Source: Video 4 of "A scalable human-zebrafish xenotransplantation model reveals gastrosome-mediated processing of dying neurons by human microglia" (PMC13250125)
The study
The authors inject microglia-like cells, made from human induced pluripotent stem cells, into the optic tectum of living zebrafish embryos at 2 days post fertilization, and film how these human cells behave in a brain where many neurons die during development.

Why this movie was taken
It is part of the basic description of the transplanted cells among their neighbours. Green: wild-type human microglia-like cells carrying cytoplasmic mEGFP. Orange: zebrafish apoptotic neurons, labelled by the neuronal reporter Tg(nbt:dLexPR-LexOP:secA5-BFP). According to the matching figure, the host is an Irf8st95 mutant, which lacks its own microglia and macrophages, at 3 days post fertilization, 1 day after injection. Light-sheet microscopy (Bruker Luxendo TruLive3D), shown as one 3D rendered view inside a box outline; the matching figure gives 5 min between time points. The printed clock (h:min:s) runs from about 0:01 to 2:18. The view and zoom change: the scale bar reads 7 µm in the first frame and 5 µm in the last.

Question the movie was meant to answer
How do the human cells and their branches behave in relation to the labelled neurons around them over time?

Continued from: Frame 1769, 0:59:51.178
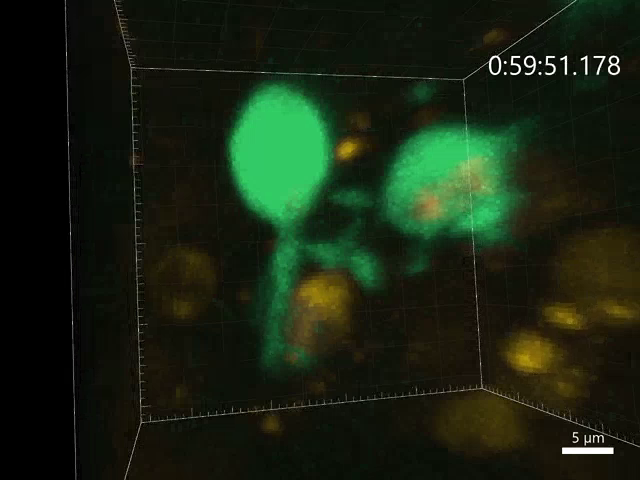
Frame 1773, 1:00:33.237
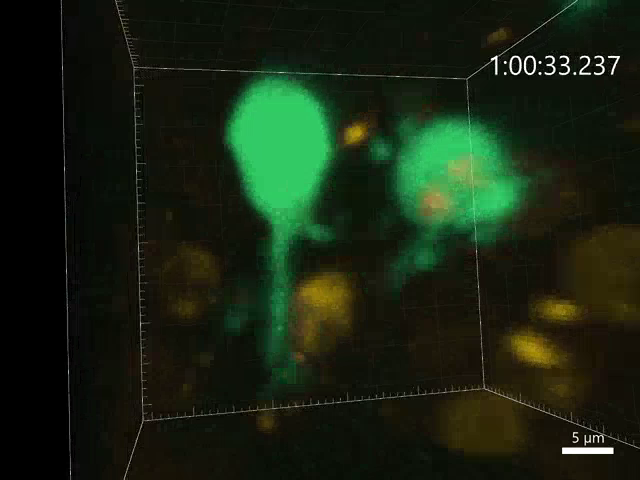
The tapered human cell dismantles most of its hold on the large annexin-marked body as the clock crosses an hour, probably one 5-minute step. It pulls the arching side branch and its bulb back to a stub about 4 µm long, clearing the top and far side of the body, while the main arm straightens and thins along the near flank to about 16 µm. Local collapse of the cytoskeleton in one branch but not the other would explain losing one while another persists. The body stays about 6 µm wide and marked, so this again favours reversible probing over a closing phagocytic cup. The soma becomes teardrop-shaped, possibly under tension along the arm.

The neighbour now extends a beaded branch of about 6 µm toward the same body, without reaching it. Its far side is blunter, and its two marked patches remain within the soma, slightly closer together. A bulb about 2 µm wide appears between it and the free speck, perhaps the tip of a thin branch, but no connection is clear and the speck remains uncollected.

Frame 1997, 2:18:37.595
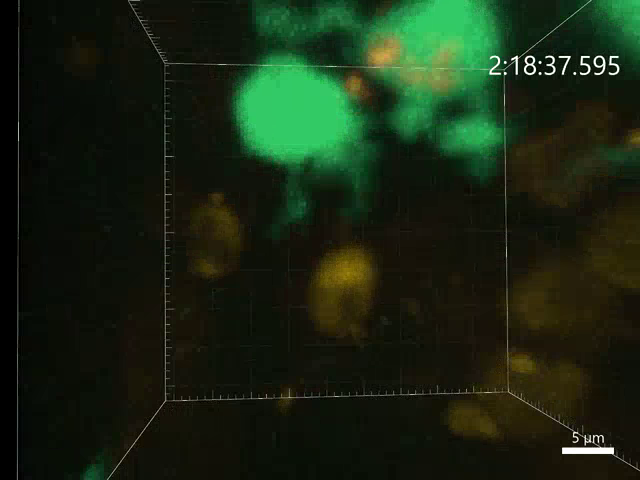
The tapered human cell leaves the large annexin-marked body unenclosed and moves its effort to other targets. Its arm lies along the flank at 1:06, is a short stub by 1:18, reaches back at 1:31 and is short again by 1:45. From about 1:36 it also sends a branch to a dimmer marked body, roughly 5 by 7 µm, on its other side. The branch caps it at 1:40, lets go by 1:45, runs across it at 1:50 and grips it with a thick club at 1:56, then is gone by 2:01 with the body still there. At 2:18 two branches point toward the large body without touching it. That body's steady size and signal fit failed uptake, but it could also be a living neuron carrying newly made reporter.

At 2:01 the cell stretches toward its neighbour, apparently meeting it, and the free speck lies within this extension until about 2:06, dulled like the neighbour's cargo. By 2:11 the extension has withdrawn and the speck sits at its tip, then just off the cell's edge at 2:18. Incomplete uptake, release or overlap in depth are all possible.

The neighbour's soma shifts at least 12 µm, mostly after 1:31. Its cargo travels with it, the strongest evidence yet for internalised debris. Other mEGFP-filled cells or branches crowd in behind it.

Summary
In an irf8-mutant tectum, expected to lack its own microglia (PMC4304715), two human microglia-like cells probed annexin-marked neuronal material with changing branches. Zebrafish's own microglia extend branches containing actin and microtubules, engulf dying neurons with them and abort about 40% of their cups (PMC9674339).

The tapered cell repeatedly visited one large marked body, about 6 µm wide. It withdrew a branch at about 0:05, returned at 0:10 and kept a two-armed hold through 0:20, then largely let go by 0:25. It was back by 0:33, reached around the body at 0:55 and dismantled most of this hold at about 1:00. Further approaches and withdrawals followed, without enclosure. Between about 1:36 and 2:00 it also gripped a second, dimmer body twice and let go. Apparent regrowth at clock restarts was replay.

The neighbour carried marked patches from the start. They redistributed within its profile and travelled with its soma as it shifted about 12 µm, as phagosomal cargo would. The tapered cell showed only a faint patch in its soma at about 0:25–0:35. A free speck lay uncollected between the cells for nearly two hours, within the tapered cell's extension at 2:01–2:08, and outside it again by about 2:18; whether it was ever engulfed is unclear.

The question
The movie largely answers this for branch behaviour: contacts with labelled neurons are transient and repeated. It shows withdrawal at 0:05:21, a two-armed hold at 0:19:56, release by 0:24:57 (still seen at 0:29:56), a second target gripped and released between 1:36 and 2:01, and approach without contact at 2:18:37. Branches return to the same bodies, so they appear to probe reversibly, but guidance toward them is not proven. Uptake of either body is not seen. In other films of this study, engulfed bodies become enclosed by a complete ring of mEGFP and are drawn to the cell; no such ring closes here. The neighbour's marked patches (0:01:28 to 2:18:37) suggest earlier engulfment, but their entry was not filmed. Overlap in one rendered view, coarse sampling, only two cells followed and no acidity marker leave contact, internalisation and digestion uncertain.

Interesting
1. The large body was visited for two hours but kept its size and signal. It could be a living neuron containing newly made reporter, a corpse too large to engulf, or one with weak eat-me signals, or uptake may simply need more tries: in another film of this study, a human cell covered a marked body, let go, and drew it in about an hour later. Repeated visits are well supported; the cause is not. A caspase reporter, a neuronal membrane marker and a separate phosphatidylserine probe, with longer filming, would help. A centrosome marker would test whether branches fail because it does not enter them; in zebrafish microglia its entry accompanies successful engulfment (PMC9674339).

2. The cell with more apparent cargo was often rounder and less branched than the tapered cell. Digestion may reduce probing; zebrafish microglia that cannot digest their cargo engulf less (PMC9674339). With two cells this is only a hypothesis. Branch number could be compared with phagosome load across many cells, using a lysosomal dye and blocking acidification.

3. At 2:01 the tapered cell reached its neighbour with the speck inside its extension, and the speck later lay between them. The cells might compete for debris, or even exchange it. Confidence is low, because depth overlap could explain this. Differently labelled cells with membrane markers and a pH-sensitive cargo, filmed every 30 seconds, could show who takes it up.

